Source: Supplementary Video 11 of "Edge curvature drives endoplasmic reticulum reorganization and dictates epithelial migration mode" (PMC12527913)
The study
The authors grow sheets of MDCK cells (a dog kidney epithelial line) around PDMS stencils, then lift the stencils off so that cells migrate into gaps whose edges are convex, concave or flat. They look at how structures inside the cells at the edge, including the endoplasmic reticulum (ER), are arranged and move at each kind of edge.

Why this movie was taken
It is the high-magnification live view of the ER at the migrating front of a convex edge; a companion movie shows a concave edge. The cells stably carry LifeAct (an actin marker) and were transfected with mApple-Sec61β, a general ER membrane marker that labels both ER tubules and ER sheets. Only the ER signal is described as shown, in inverted contrast (black on white). No drug treatment is mentioned. Single panel, 9 frames, with a printed clock running from 0 to 8 min (about 1 min per frame). Scale bar 10 µm. The direction of migration is not marked in the frames.

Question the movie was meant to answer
How does the ER at the front of a cell at a convex edge change in shape and position over several minutes, if at all?

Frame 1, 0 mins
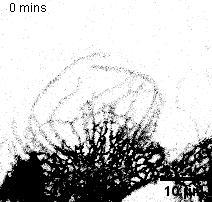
The system is the front of an epithelial sheet crawling into empty space, and in particular the ER inside a leading cell. The ER is one continuous membrane, flattened into sheets mostly near the nucleus and drawn into branching tubules toward the periphery. In other cells, tubules extend along microtubules, pulled by motors or attached to growing tips, and fuse into three-way junctions, while actin flow can push them back. At convex edges, cells generally advance with broad lamellipodia, so the movie asks whether the ER follows that protrusion, and in what form.

At the start, fine Sec61β-labelled strands spread in a fan roughly 13–17 µm beyond the dense ER, probably inside a lamella facing the gap. A crowded network with small polygonal meshes fills the cell body. Ahead of it the network opens into roughly radial tubules, and a few faint, thin strands reach farther, some joining at branch points. This fits a tubule-rich front, although the densest region is too saturated to separate sheets from packed tubules. Two faint arcs trace the fan's rim, one from each flank; they overlap near the apex about 2–3 µm apart, with no visible join. They could be peripheral ER, or weak signal from the cell margin, such as LifeAct bleed-through. One frame cannot show whether the tubules are advancing.

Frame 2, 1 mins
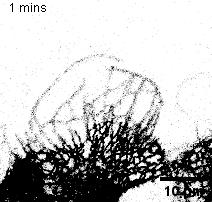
The leading cell is rewiring its peripheral ER: over this minute the tubules inside the fan change course and connections, and the two arcs at its rim change at their free ends. The arc from the sparse flank has lengthened by about 2–3 µm and now bends down toward the other arc, while that second arc has lost a few micrometres of its free end. Such growth and withdrawal of loose ends is how ER tubules search for partners in other cells.

On the denser flank, a faint radial strand becomes a more continuous Sec61β-labelled tubule running from the dense network to the rim, and a fine strand now meets the free end of the second arc. On the opposite side, a long wavy tubule has straightened, as if under tension or aligned along a track. Microtubule-based extension probably drives this, although membrane moving into focus could also make a strand seem to fill in.

At the base, the polygonal meshes have rearranged, consistent with tubules sliding and junctions forming or dissolving. The dense network has also gained about 0.5–2 µm, most on the denser flank. The strand meeting the rim modestly favours peripheral ER there, without excluding LifeAct bleed-through.

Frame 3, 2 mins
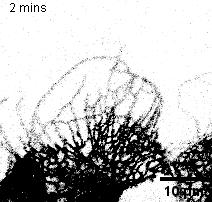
The leading cell joins its two peripheral arcs into one continuous arch: the arc from the sparse flank has reached over the apex and now meets the one from the denser flank. A radial tubule rises to the same place, and the second arc's old free end remains as a short cross-link, so the three enclose a small polygon. Tip growth followed by membrane fusion would do this, but the label cannot tell fusion from tubules lying across one another. A margin signal would be less likely to make such links, which favours reading the rim as ER.

Near the middle of the fan's base, short Sec61β-labelled tubules have lengthened into near-parallel spokes, some reaching the thin transverse strand ahead of them, probably along microtubules. Extension is not uniform: a prominent radial tubule that reached the rim has faded at its outer end, so tubules are also being lost, moved or taken out of focus. At the apex, a faint strand now extends slightly beyond the arch.

Behind the spokes, many meshes have become slanted slits, suggesting tubules are being pulled into alignment, and the dense network has gained further ground where the spokes thickened. The neighbour beside the denser flank also has a faint rounded arch ahead of its dense ER.

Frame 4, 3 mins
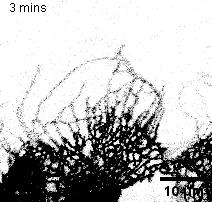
The leading cell is filling in its forward ER: spokes laid down earlier are becoming a denser network, while a few tubules probe farther out. In the middle and on one flank of the fan, Sec61β-labelled membrane has thickened and cross-connected between the spokes, and many slanted slits behind them are now smaller, rounder meshes. New branches and fusions would do this, with more membrane flowing in along existing tubules, so the dense front gains up to about 1 µm. The opposite flank stays sparse.

Beside the sparse flank, a short faint strand has lengthened by about 7 µm in a minute. In COS-7 cells, ER tubules grow at about 1 µm/s [PMC11494354], so microtubule-based extension could easily do this between frames, though the strand may lie in a neighbour or have come into focus. The strand past the apex is more continuous, and another now projects beyond the other flank.

The rim is therefore better read as probably an ER tubule arching inside the lamella, with the cell's true edge farther out. In a companion movie of another convex-edge cell that shows actin, the outermost ER tubules likewise arch several micrometres behind the actin margin. The arch's position thus does not report the position of the cell's front.

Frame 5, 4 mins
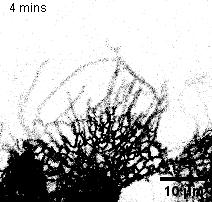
The leading cell is converting cross-linked peripheral ER into straighter radial tubules, while the dense network creeps forward by about half a micrometre. The tubule reaching the fan's apex is now straighter and more continuous, while the oblique link crossing its base has largely disappeared and several near-parallel spokes occupy that region. Probably junctions have slid or cross-links been lost as tubules aligned along microtubules, though a focus shift could hide thin links.

On the denser side of the apex, the kink where the two arcs met has been drawn into one straight line, and the arch bends sharply where the radial tubule joins it, as expected of membrane tubules under tension at a junction. On the sparse side the arch stays smoothly curved, with nothing yet visibly attached to its middle. This strengthens the ER reading. The strand beyond the apex has swung sideways and become patchy, whereas the one beside the sparse flank has lengthened slightly.

Farther back, many meshes that had just filled in have opened into clearer polygons: this network remodels in both directions.

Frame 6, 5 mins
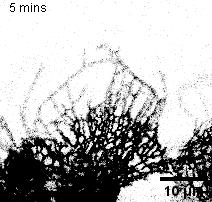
The leading cell is now tying its outermost ER tubule to the network behind it, so the fan is becoming a frame of large polygons while the dense ER advances by roughly half a micrometre. On the sparse flank, two faint Sec61β-labelled strands now bridge to the arching rim. On the other flank, spokes fork and meet it, with several finer parallel tubules beside them. These links suggest tip extension followed by membrane fusion, which atlastins carry out in other cells, though faint tubules coming into focus could contribute.

The smooth arc on the sparse side has gained a sharp corner, with a new short strand projecting outward there. A tubule branching from the rim and pulling on it would produce that geometry, further supporting the ER reading. Outside the arch, the strand past the apex has bent sideways again and the one beyond the sparse flank has stopped lengthening, but the one beyond the denser flank has grown by about 2 µm.

Near the base, several clear meshes have closed while others have become slits; tension-driven loop closure, incoming tubules or sheet expansion could fill them, but saturation hides which.

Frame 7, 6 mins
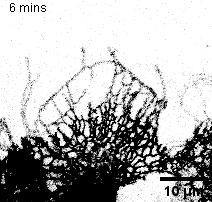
The leading cell is consolidating its outer ER frame: the bridges made a minute ago are still there, and the tubules between them are pulled nearly straight. On the sparse flank, both bridges to the rim are now continuous, and the rim runs almost straight to its sharp corner, where the outward branch has also filled in. This fits three-way junctions under membrane tension, although one minute of survival does not make them stable, and all faint tubules, also in the neighbour, sharpen abruptly in this frame, so better focus probably contributes. New growth continues, with a short tubule hanging inward from the rim near that corner and small loops closing behind the opposite flank.

The outermost tubules are less settled. The strand past the apex has lost its sideways end, while the one beside the sparse flank now forks, its main arm taking a new course, probably along a different track. The strand beyond the denser flank has lengthened again.

Toward the base, many slits are again distinct polygons and a large gap has been subdivided, so mesh closure is partly reversible. The middle of the dense front holds its ground this minute, while it gains up to about 1 µm on the sparse flank.

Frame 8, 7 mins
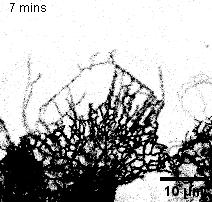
The leading cell is moving membrane into a few radial routes while pruning weaker side branches. The tubule leading to the fan's apex is now much thicker and more continuous along its length, and parallel spokes on the denser flank have also broadened. Neighbouring tubules probably zipped together along shared microtubule tracks, or more membrane flowed into them; this resolution cannot separate the two.

Near the rim's corner, the short inward tubule is gone and the outward branch is reduced to a stub and a detached-looking fragment. Retraction is likely, because the arch beside them is as sharp as a minute ago, though the branch could have moved out of the focal plane. The bridges on the sparse flank remain, one fainter near the rim. Beyond that flank, the side arm of the forked strand has become distinct, and the strand beyond the opposite flank has straightened.

Meshes at the base have reshaped again. As the spokes thicken and cross-link, the dense ER front moves up by about 2 µm on the denser flank, one of its larger gains, and by about 1 µm on the sparse flank.

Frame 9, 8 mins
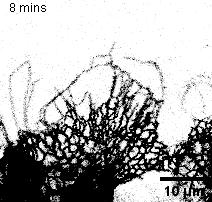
The leading cell is now building a second, more distant tier of ER beyond the old rim, so last minute's pruning was only part of the turnover. The Sec61β-labelled strand beyond the denser flank has gained about 8 µm, bending to run across the front toward the apex without visibly joining it. At the apex, a strand reaches farther out and its side arm meets the rim, enclosing a small polygon where only a loose fragment lay before. Beside the sparse flank, a second long strand closes a narrow loop with the forked one, possibly in a neighbour. Microtubule-based extension and fusion probably drive this, though refocusing could reveal existing tubules. The bends may follow microtubules curving along the cell margin, which is unlabelled here.

Behind the rim, a free oblique tubule has joined a spoke, and basal slits have reopened as rounder polygons. Over eight minutes, tubules repeatedly explored and reconnected while the dense ER behind them advanced by about 4–7 µm and the arch itself drew back by about 2–3 µm, so the sparse, tubule-only zone between them narrowed from about 13 to 8 µm.

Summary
The leading cell feeds ER from a dense reservoir near its body into tubules that extend, fuse, straighten and disappear beneath its front. At 0 min, Sec61β marks a crowded network, roughly radial tubules and two separate faint arcs ahead. Between 1 and 2 min the arcs joined into one arch, and from 2 to 4 min near-parallel spokes lengthened, one rising to the arch's apex. By 6 min, bridges and the arch formed large polygons, and by 8 min new tubules curved beyond it. Some side branches vanished at 7 min. In other cells, microtubule motors, growing microtubule tips and atlastin fusion drive such changes, balanced by tension that slides junctions and closes loops [PMC11494354]; none of these is labelled here.

Meanwhile the dense ER front advanced steadily, by about 4–7 µm along the leading cell and about 4 µm in the neighbours, while the arch drew back about 2–3 µm. The meshes of the dense network moved forward as a whole by only about 2 µm, as did the rear boundary of the labelled cells, so the rest of the gain is spokes thickening and cross-linking. Sharper focus, especially from 6 min, may add up to about 2 µm in places. Stage drift could produce the shared forward shift, but not the convergence of arch and dense ER.

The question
The movie answers this partly. The forward ER stays mostly tubular: radial spokes dominate at 2 and 4 min, linked polygons at 6 min, and more distant curved tubules appear by 8 min. Its position changes too, as the dense network gains several micrometres and single tubules lengthen by 2–8 µm within a minute. COS-7 ER tubules grow at about 1 µm/s [PMC11494354], so one-minute frames probably miss many extensions and retractions. I saw no clear broad sheet at the front, though saturation hides sheets nearer the body. With the cell margin and migration direction unmarked, the movie cannot show whether ER keeps pace with protrusion. In a companion movie of another convex-edge cell with actin shown, the outermost tubules trail the actin margin by about 6 µm at first and about 2 µm after 25 min. In the companion concave-edge cell, dense ER reaches almost to its outer limit, with no such wide tubule-only zone. One cell of each kind cannot show that curvature causes the difference.

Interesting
1. The arch retreats about 0.3 µm/min while the dense ER advances. Actin retrograde flow may carry this tubule rearward, since lamellum flow in other spreading cells runs at 0.05–2.5 µm/min [PMC2535565], or tension from the spokes may pull it in. It was already retreating before the bridges attached, which slightly favours flow. The relative movement is fairly certain, the cause a guess. Imaging LifeAct alongside, then blocking myosin II or cutting spokes by laser, would separate these.

2. New outer tubules bend along the front and close loops (8 min), with similar loops beside the sparse flank and in the neighbour on the other side. They may follow microtubules curving along the margin. I am moderately sure they grew rather than came into focus. Fast volumetric imaging with labelled microtubules and low-dose nocodazole would test this.

3. Polygons become clearer deep in the basal network, also in the neighbour (0 versus 8 min). Sheets may be converting to tubules, or the cells thinning; sharper focus is an equally plausible explanation, because faint tubules everywhere sharpen abruptly at 6 min. Unsaturated super-resolution imaging with sheet (CLIMP63) and tubule (reticulon) markers would decide.

